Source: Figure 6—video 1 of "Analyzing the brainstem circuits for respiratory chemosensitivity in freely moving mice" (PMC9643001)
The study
The authors image calcium in brainstem neurons of awake adult mice with a GRIN lens and head-mounted mini-microscope, while recording breathing by whole-body plethysmography (WBP) and changing inspired CO2.

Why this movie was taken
It is an example recording from the rostral medullary Raphe. A virus carrying GCaMP6s under the SERT promoter labels serotonergic neurons; GCaMP6s brightens when calcium rises. Top right: motion-corrected fluorescence video (greyscale, 696 x 650 µm) with three outlined regions of interest. Top left: fluorescence traces of regions C00, C02 and C04. Bottom left: breathing frequency (f), inspired CO2 (%) and the raw WBP breathing trace. Bottom right: video of the freely moving mouse in the chamber. The orange line appears to be the playback cursor. The general protocol is baseline at 0% CO2, about 3 min each at 3% and 6%, then 0% again; the analyser read-out lags by about 15–20 s. The time axes run to nearly 800, apparently seconds; playback speed is not stated.

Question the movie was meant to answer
Does calcium activity in these Raphe neurons change with inspired CO2, and if so, how and when?

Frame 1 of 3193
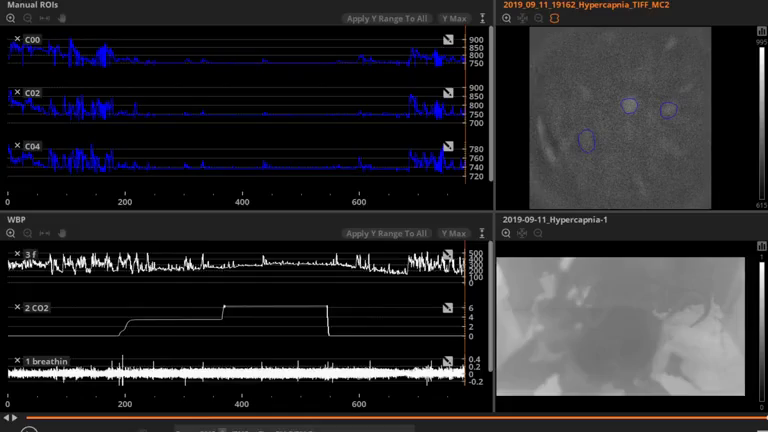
Serotonergic neurons of the rostral medullary Raphe are the cells under test. Other work shows that they excite the brainstem breathing network and spinal motor pools, that their firing falls from waking to sleep, and that some respond to CO2/pH. GCaMP6s reports their calcium, a slow proxy for spiking, while inspired CO2 acidifies blood and brain and should drive breathing.

The playback cursor sits at the end of the record, so the mouse is back on 0% CO2, and the three outlined somata glow only faintly above background. The traces already show the whole test. All three neurons fire calcium transients through baseline, then drop sharply near 180 s, about 10 s before the CO2 read-out rises; the analyser lag could account for that order. C02 still fires one large transient near 217 s, but from about 250 s all three lie near their floor through about 3% and 6% CO2, apart from small blips. A modest burst follows near 600 s, and strong recovery comes near 683 s, over two minutes after CO2 falls at about 545 s.

Breathing frequency stays jagged until about 250 s, well after the calcium drop, and it jumps together with the neurons near 683 s. Thus these cells look suppressed during hypercapnia, but their activity may instead follow arousal, sniffing or movement, which the mouse video may help separate.

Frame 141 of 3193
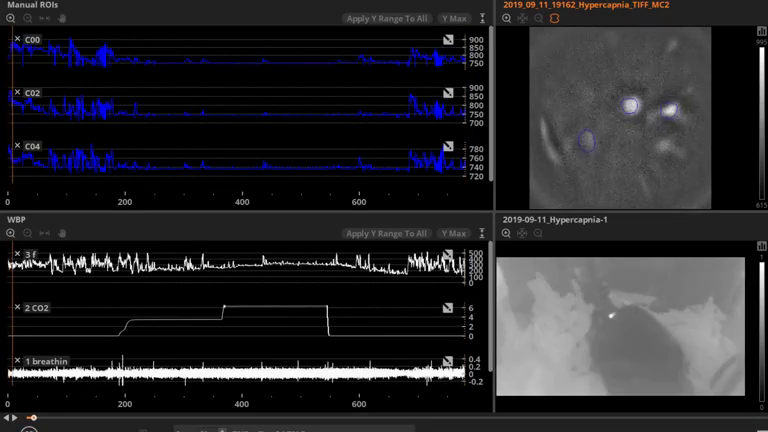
While the mouse breathes 0% CO2, the Raphe serotonergic neurons are active, each on its own schedule. Playback has jumped back to the start, so the brightening since the previous frame compares two points in the record and is not a response to gas. Over roughly the first eight seconds, the lower-left neuron starts bright and fades, the rightmost peaks near 4 s and then dims somewhat, and the central one rises from faint to bright and stays so. GCaMP6s signals that cross like this probably reflect separate bouts of firing with different excitatory and inhibitory input. A focus shift or common brain movement would tend to change them together, though residual motion may contribute.

The mouse turns in its nest during the first 4 s, just as the central neuron brightens, so movement or arousal may trigger that rise. The lower-left cell fades during the same turn, however, so the input is not shared equally. Because CO2 is unchanged, these cells need no hypercapnic drive to be active, which leaves ample baseline activity for a later fall to reveal.

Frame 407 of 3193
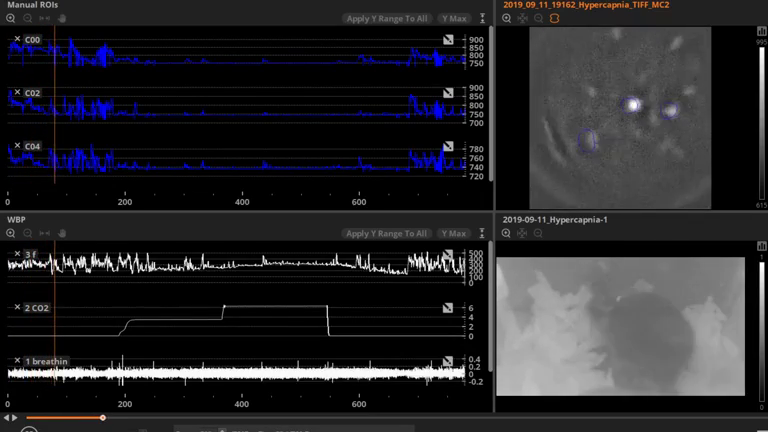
The Raphe serotonergic neurons rise together, quiet together and then reactivate together, all on 0% CO2. The rightmost and lower-left cells first climb to a shared peak near 38 s while the central one is bright. By 62–68 s, as the mouse becomes nearly still, the rightmost fades almost into background, the lower-left one disappears, and the central one falls to about half its peak but keeps a clear signal, perhaps through stronger tonic firing. From about 69 s, when the mouse starts to move, all three brighten within a few seconds, several cells outside the outlines become visible, and they flare again near 79 s after a brief dip.

This adds a shared component to the independent timing seen earlier. The mouse has turned across the chamber by the rebound, and breathing frequency begins to swing widely at about that time. A common rise in arousal, movement or sniffing could therefore be driving both cells and breathing, as other work on serotonergic neurons would suggest. The field's edge also changes at the rebound, so brain displacement may add to the brightening. Either way, stillness on 0% CO2 is enough to quiet two of these three cells, so a later silence cannot be credited to hypercapnia on timing alone.

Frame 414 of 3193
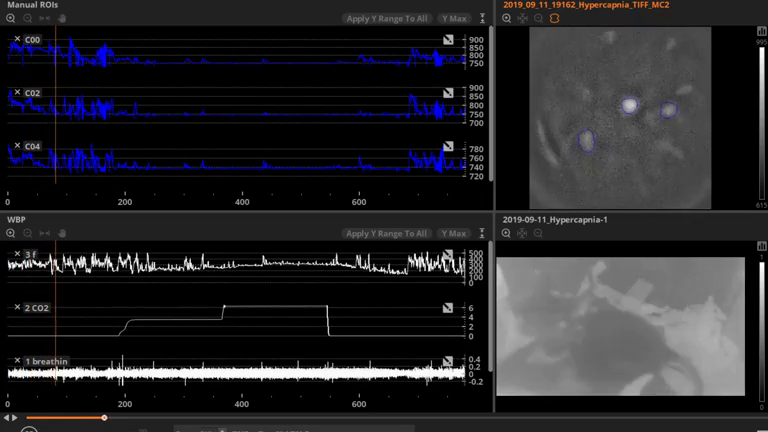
The Raphe serotonergic neurons stay active as the mouse, already moving for about ten seconds, swings back across the chamber. Within about 2 s of recording, on 0% CO2, it goes from a compact shape in mid-turn to a stretched one with its tail exposed and the nest material pushed aside. All three outlined somata remain visible, with the central one slightly dimmer than a moment ago. This supports a link between the rebound and behavioural arousal, and probably shared excitatory or motor-related input, since other work shows many Raphe serotonergic neurons fire more during waking movement.

Movement also shifts the tissue. The three somata slide together by roughly 10–20 µm, from off-centre back into their outlines. That strengthens the earlier concern: some fast trace fluctuations here, especially for the faint lower-left neuron, may come from a cell entering or leaving its outline. The central neuron's dimming could likewise be defocus or falling calcium.

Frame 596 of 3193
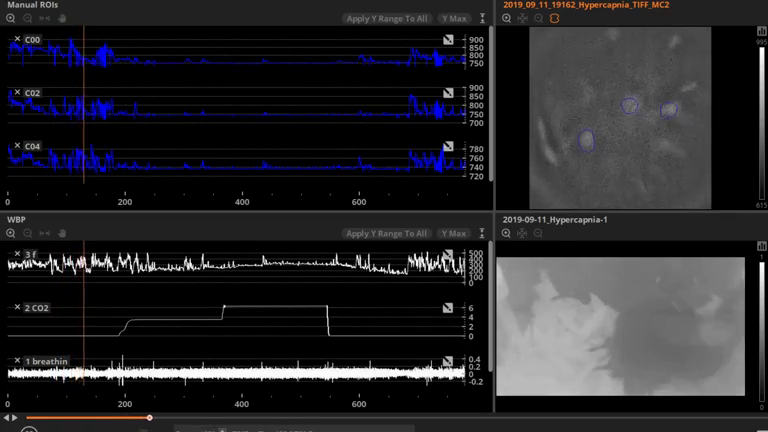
The Raphe serotonergic neurons follow the mouse's pauses and movements as a group, yet keep separate patterns while it explores. Over roughly 50 s, still on 0% CO2, the animal first holds still from about 86 to 92 s; the rightmost and lower-left cells sink to background and the central one declines. When it moves again near 94 s the outer two brighten at once. It then turns repeatedly, reverses direction and moves to the other side of the chamber, while breathing frequency swings widely. The central neuron reaches a peak near 107 s, then fades stepwise almost to background by about 130 s. The other two flicker up and down, both bright from about 118 to 125 s while the central cell is falling.

GCaMP6s clears within seconds, so this roughly 25 s decline probably reflects falling spike input, perhaps through inhibition or loss of a specific excitatory drive. Tilting of the focal plane could contribute. The fade also weakens my suggestion that the central cell fires more tonically. Movement may permit activity in these neurons, but it does not sustain it in each one, and a single cell can go quiet without added CO2.

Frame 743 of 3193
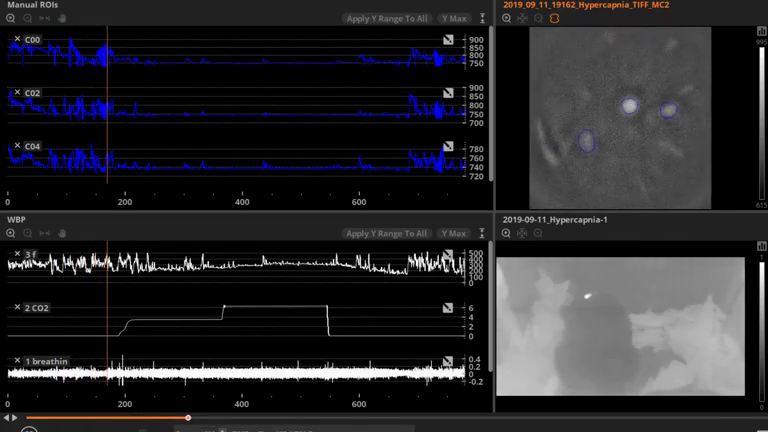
The Raphe serotonergic neurons fire strongly right up to the likely arrival of CO2. Around 137 s, as the mouse moves little, all three are faint; near 142 s the rightmost and lower-left cells brighten briefly while the central one stays modest. By about 147 s all have dimmed again, then the central and rightmost cells climb steeply, and the central one is still bright near 168 s. It therefore recovers from its earlier fade, perhaps because a specific excitatory input returned.

Around 155–166 s the mouse is turned toward its nest, perhaps grooming or handling it, and the somata slide by up to several tens of micrometres, leaving the lower-left outline apparently empty. The central cell is bright even when off-centre, so probably truly active, but the dense trace swings here, some dipping below the later quiet floor, are partly displacement.

The CO2 read-out is still 0%, but its 15–20 s lag puts the true rise at roughly 170–175 s. The coming silence thus need not precede the gas, though the mouse's behaviour must still be checked.

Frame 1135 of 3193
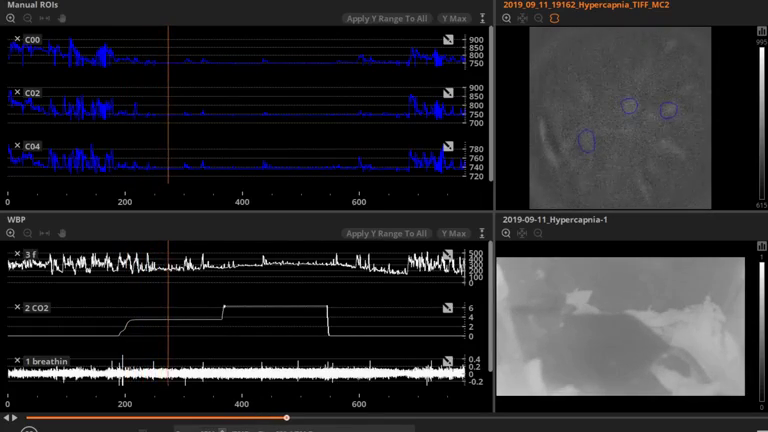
The Raphe serotonergic neurons lose most of their activity in two steps as the mouse begins breathing about 3% CO2. The first, near 180 s, falls seconds after the likely true arrival of gas: all three somata dim. The mouse also goes still and its breathing slows from about 180 to 185 s, so a pause like those that quieted the cells earlier could start the drop. But when it moves again, from about 187 to 222 s, it is roughly as active as late in baseline and breathing frequency is still jagged, yet average calcium in all three cells stays at only about half its earlier level. That fits CO2-linked suppression, perhaps through inhibitory input, though sensing the new gas could also matter.

Suppression is incomplete at first. Near 217 s, after at least 40 s of gas, the rightmost cell fires one large transient close to its baseline peaks as the mouse moves vigorously, while the other two rise only slightly. Small transients continue until about 250 s. All three then sink almost into background as the mouse settles into one posture by about 255 s and breathing slows and steadies. Reduced arousal probably adds to this second step, and less sniffing may mask any CO2-driven rise in frequency.

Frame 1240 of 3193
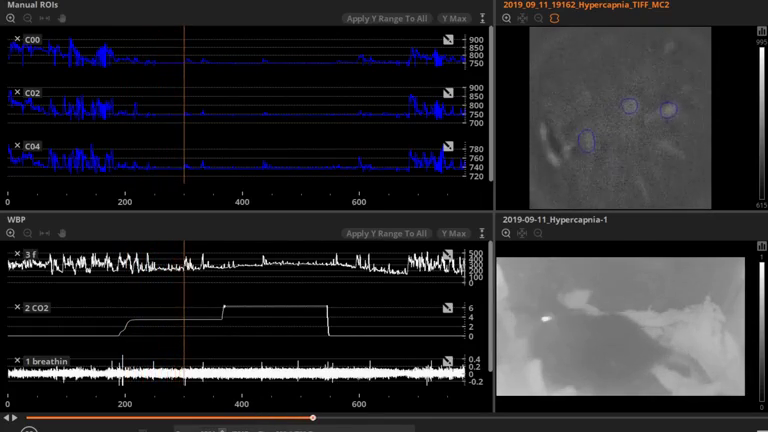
The Raphe serotonergic neurons stay nearly silent while the mouse rests in steady 3% CO2, then brighten weakly together when it stirs. From about 273 to 296 s the animal barely changes posture, breathing is comparatively regular and all three somata stay close to background. Near 301 s its head and upper body shift; the rightmost and central cells reappear, the lower-left one faintly, along with cells outside the outlines near the edge of the field. Breathing frequency begins a burst of sharp swings at about the same time.

CO2 is unchanged, so this probably reflects a brief arousal or motor input reaching both the neurons and the breathing network, though tissue displacement may add to the brightening. The cells therefore remain excitable. The traces barely lift, far less than in the rebound that began near 70 s on 0% CO2, which fits CO2-linked suppression damping an arousal input; however, this movement is also much smaller.

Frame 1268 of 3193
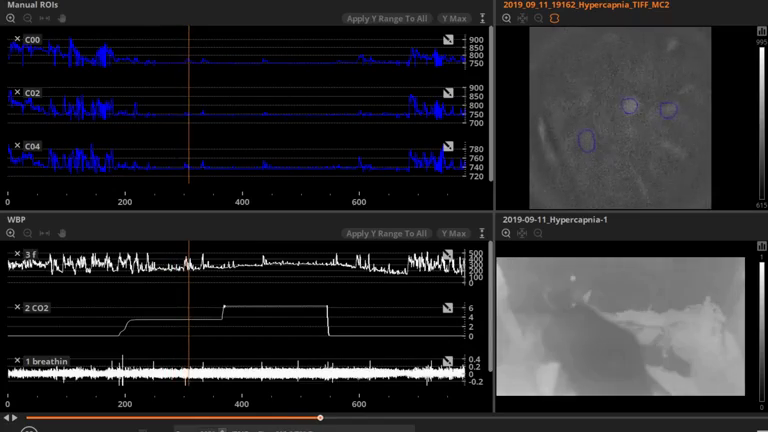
The Raphe serotonergic neurons split in their response to this small bout, still in about 3% CO2. The rightmost and lower-left cells fade toward background within about 5 s, while the central one goes on brightening to a modest peak near 305 s and is still close to it at 308 s. The mouse turns and lifts its head away from the nest, pauses at about 305–307 s, then moves again, and breathing frequency is still swinging.

The outer two cells therefore look driven by a brief arousal or movement-onset input, with calcium clearing at a pace GCaMP6s allows during the pause. The central cell's slower, longer rise could reflect longer firing or slower calcium clearance, and posture changes could also shift focus. All of these lifts remain small compared with baseline, although the animal's movement has grown into a clear change of posture. That fits CO2-linked damping, probably through added inhibition, but the bout is short and single cells also fell quiet during exploration on 0% CO2.

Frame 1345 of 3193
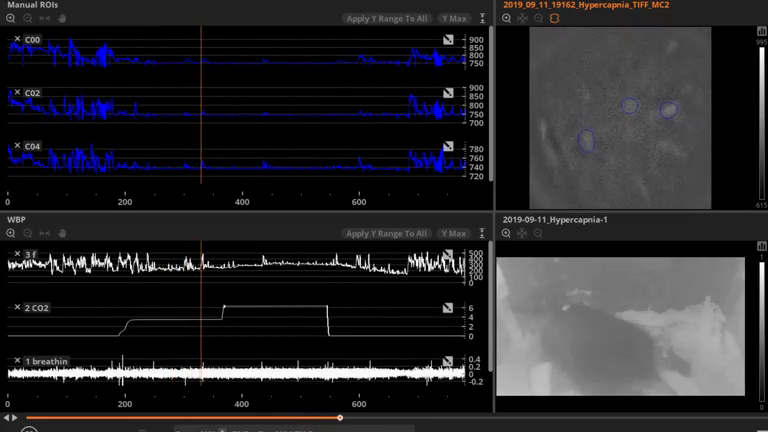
The Raphe serotonergic neurons go quiet again as the mouse settles, then begin to reactivate weakly when it next moves, still in about 3% CO2. The central cell's signal decays from about 308 to 318 s as the animal's head movements die away. From then to about 327 s the mouse holds its stretched posture and all three somata sit close to background. By about 329 s its trunk shifts and broadens, and the rightmost and lower-left cells brighten while the central one has not yet risen. Breathing frequency is about to jump in a sharp spike at the cursor.

This second pairing strengthens the case for a brief movement-onset or arousal input reaching both the neurons and the breathing network. The outer two cells again react first, so the input probably reaches the central one later or with different weight, although displacement could contribute. The traces again rise only slightly, which fits CO2-linked damping.

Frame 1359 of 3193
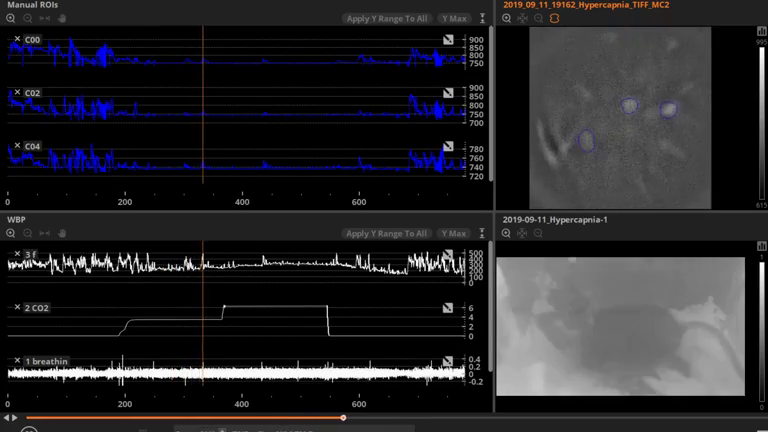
The Raphe serotonergic neurons build up calcium through a vigorous turn, still in about 3% CO2. Over roughly 4 s the mouse swings to the other side of its nest, then turns back and stretches out with its tail exposed. The central cell joins the outer two during the swing, and it and the rightmost are brightest once the animal is back, while the lower-left cell stays faint. This fits a burst of arousal or motor input that GCaMP6s sums and reports late, although the elongated cells near the edge of the field, now paired with a dark band, suggest some tissue displacement too.

The central cell is thus delayed rather than undriven, and the lower-left cell is now the odd one out. Because the mouse moves strongly yet the traces lift only slightly compared with 0% CO2, damping linked to CO2 looks more likely than weak movement, though this bout is brief.

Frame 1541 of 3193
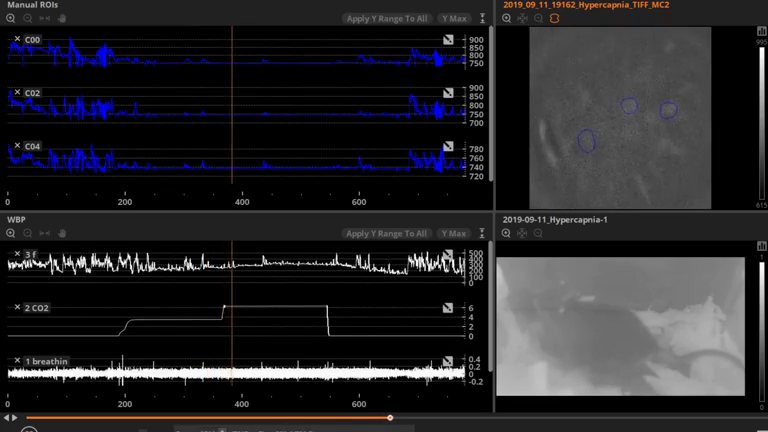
The Raphe serotonergic neurons do not respond visibly as inspired CO2 rises from about 3% to 6%. Their last burst clears as the mouse settles: by about 341 s the rightmost and central somata are barely above background and the lower-left one is lost. All three stay at their floor to about 383 s. The read-out steps up near 369 s, so the gas probably arrived near 350 s, leaving roughly 30 s of exposure.

The animal holds one posture throughout, which makes this a cleaner test than the first CO2 step. Breathing frequency stays regular and drifts up slightly, as expected if chemoreceptors elsewhere drive the breathing network without help from these cells. Some serotonergic neurons are CO2-excited in other preparations, but these show no such drive here. Stronger suppression cannot be judged, because calcium is already near its floor and quiet rest alone could hold it there.

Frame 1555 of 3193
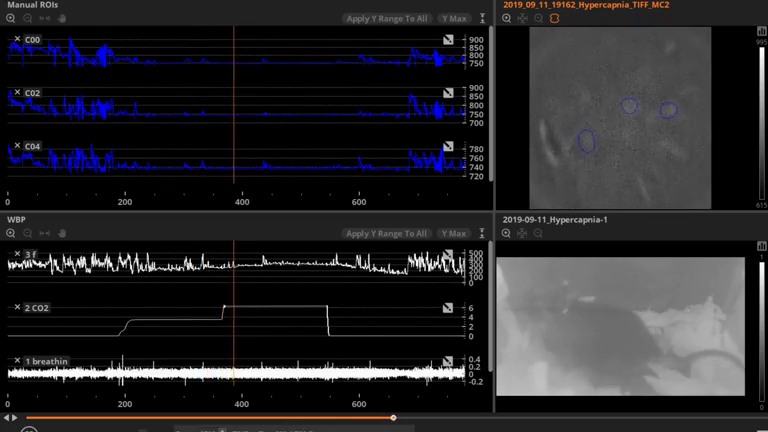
The Raphe serotonergic neurons stay silent for about another 4 s at roughly 6% CO2. All three somata remain near background and their traces lie at the floor, even though the mouse makes a small movement near 383–385 s and breathing frequency briefly blips upward. A stir this slight does not visibly recruit them.

With the analyser lag, the animal has probably now breathed the higher CO2 for about 35 s. Fast chemoreflexes should have begun by then, so a prompt CO2 excitation of these cells looks less likely, although slower acidification of brain tissue could still act later. The quiet also continues to fit rest alone. Frequency is only part of the ventilatory response, since hypercapnia commonly deepens breaths as well. The modest frequency change therefore does not show that chemoreception is weak. A larger stir would be the more telling test of whether arousal can still recruit these cells.

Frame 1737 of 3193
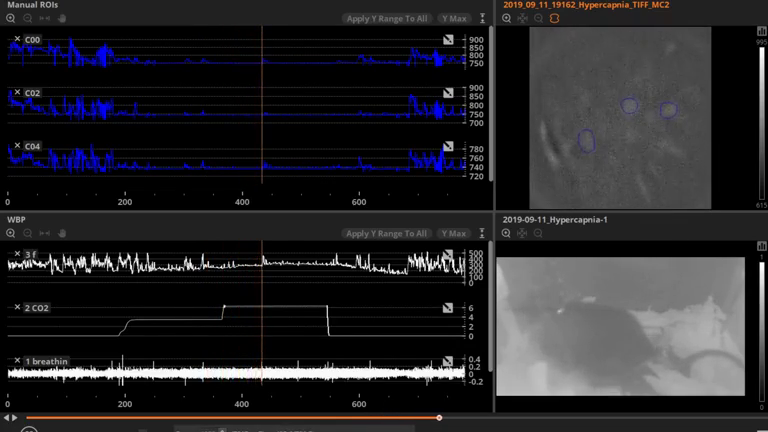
The Raphe serotonergic neurons stay silent through about 40 s more of roughly 6% CO2, then reactivate weakly as the mouse stirs. Until about 426 s the three somata remain near background, the animal holds its resting posture, and breathing frequency runs smoothly, slightly above its quiet level in 3% CO2. That rise without visible Raphe calcium again fits chemoreceptors elsewhere driving breathing. With true exposure now probably over 70 s, delayed CO2 excitation of these cells also looks less likely.

Near 434 s the mouse's head and trunk shift slightly, breathing frequency begins a sharp jump, and the rightmost and central somata reappear faintly, with cells outside the outlines. A brief arousal or motor input probably reaches both systems, though slight displacement may contribute. The neurons therefore remain recruitable at 6%. Their trace blips are about as small as those in 3% CO2, so this stir gives no clear sign of stronger damping, but movements of different size make that a loose comparison.

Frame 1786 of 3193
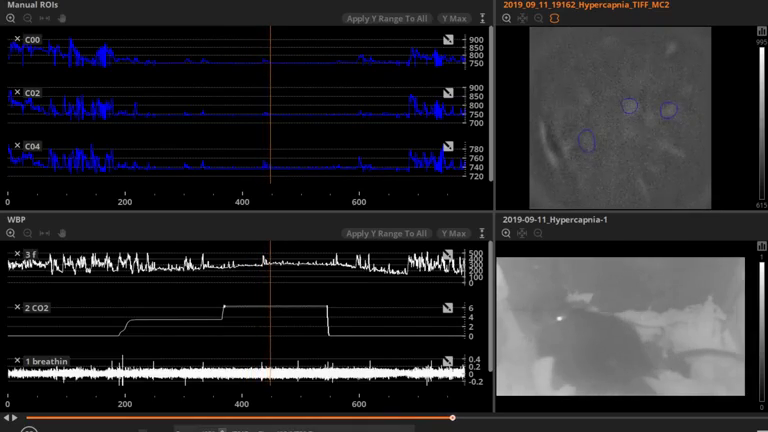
The Raphe serotonergic neurons give one brief, shared burst as the mouse rouses at roughly 6% CO2, then fall quiet once it settles. The stir grows into a clear bout: by about 436 s the animal has lifted and swung its head and reshaped its trunk, and the central soma becomes brightest, with the rightmost bright and the lower-left one faint. By about 441 s the mouse is back in its rest posture, and all three fade toward background by about 448 s, a lag GCaMP6s clearance could explain. The input is probably arousal or motor drive, with some displacement possible.

Calling this movement slight was premature. A substantial movement still lifts the traces far less than on 0% CO2, which supports CO2-linked damping more firmly, though the bout lasts only seconds. The response resembles those in 3%, so damping shows no clear dose dependence. Breathing frequency returns to its smooth, raised level while the cells quiet, so sustained Raphe calcium activity does not accompany it.

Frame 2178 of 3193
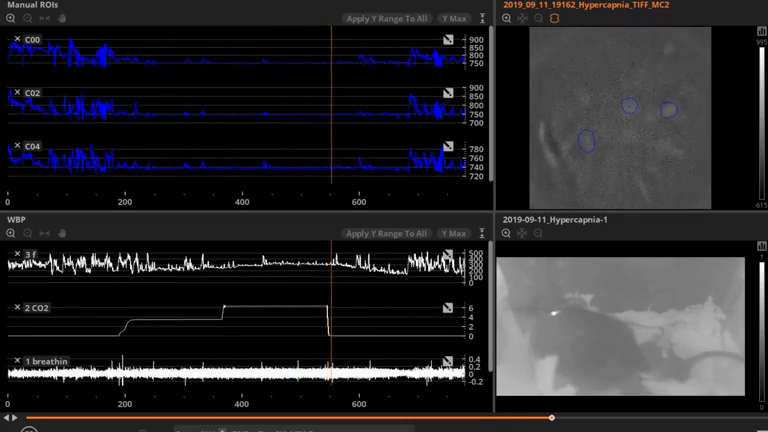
The Raphe serotonergic neurons stay silent through the rest of 6% CO2 and show no immediate rebound when it is withdrawn. From about 448 to 552 s the three somata remain near background and their traces lie at the floor. The mouse holds essentially one resting posture throughout, with only slight shifts of head and trunk. With nearly 3 min of true exposure, slow CO2 excitation of these cells now looks unlikely.

The read-out drops near 545 s, so the mouse has probably breathed 0% CO2 for 20–25 s. Lung and blood CO2 should fall quickly, yet breathing frequency stays near its raised level with only small jumps. Slower recovery of brain pH, or persistent network drive, could sustain both the breathing and the suppression. Rest alone could also hold the neurons quiet: because the animal hardly moves, this stretch cannot separate the two, and CO2-linked damping remains plausible but unproven.

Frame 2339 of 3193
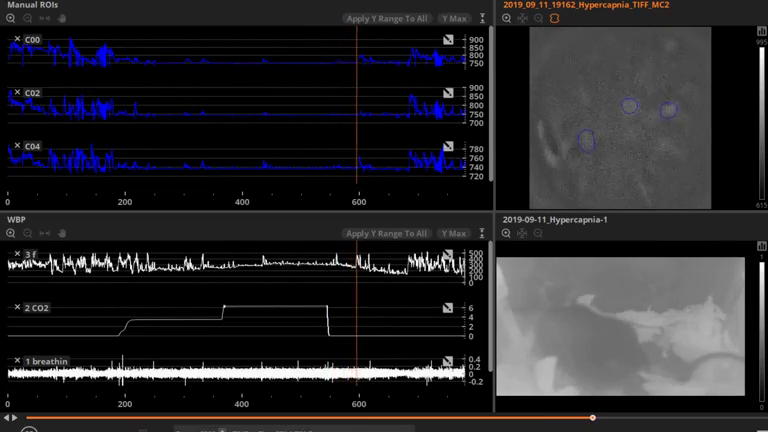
The Raphe serotonergic neurons show the first sign of returning activity on 0% CO2. Near 562 s a sharp jump in breathing frequency comes with only slight movement of the mouse, and the central soma brightens slowly to about twice its floor level by 564 s, then decays over some 20 s; the other two barely rise. With the lag, CO2 has probably been gone for about 35 s. The central cell's lift is as large as those that much bigger movements evoked in 3% CO2, which hints at early release from suppression, although one small event cannot settle it.

The cells are near their floor again until about 589 s while the animal keeps its resting posture. Near 594 s its head and trunk begin to shift, breathing frequency jumps, and the rightmost soma and, more faintly, the central one lift just above background. That is again the pattern of a brief arousal or motor input, though displacement may add to it.

Breathing frequency sinks slowly over this time, as expected if brain CO2 and pH are recovering, but increasing rest could slow breathing too. Large transients remain absent 65–70 s after the gas, so recovery is slow and still seems to need behavioural activation.

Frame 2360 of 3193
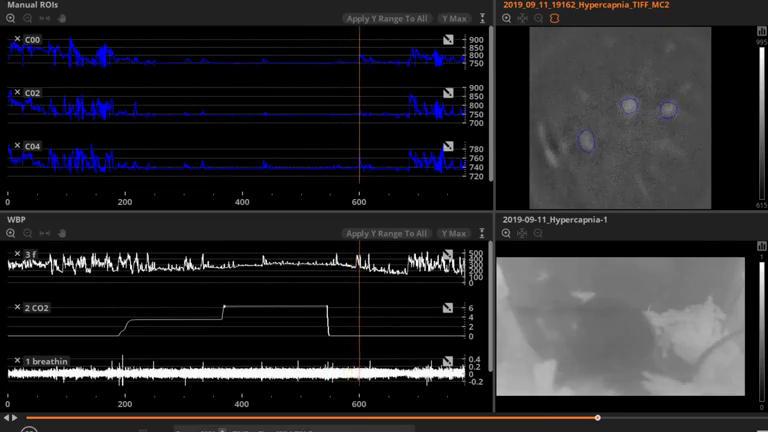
The Raphe serotonergic neurons now reactivate together, in their most sustained bout since the early part of 3% CO2. Over roughly 5 s the mouse turns its head, swings its trunk and draws into a rounder posture as breathing frequency jumps. The central soma brightens first, then the lower-left and rightmost follow, and all three stand out by about 600 s. This again fits arousal or motor input arriving with different weight or timing in each cell. Slight displacement near the edge of the field may contribute, but the somata stay within their outlines.

The gain is uneven. C00 and C04 rise clearly above their blips in CO2, and C00 decays over tens of seconds, whereas C02 only matches its bout near 332 s in 3% CO2. With CO2 probably gone for 70–75 s, the cells may be partly released from CO2-linked suppression, so that arousal recruits some of them better. A stronger bout of movement could do the same, though the animal moves less here than in the 332 and 434 s bouts.

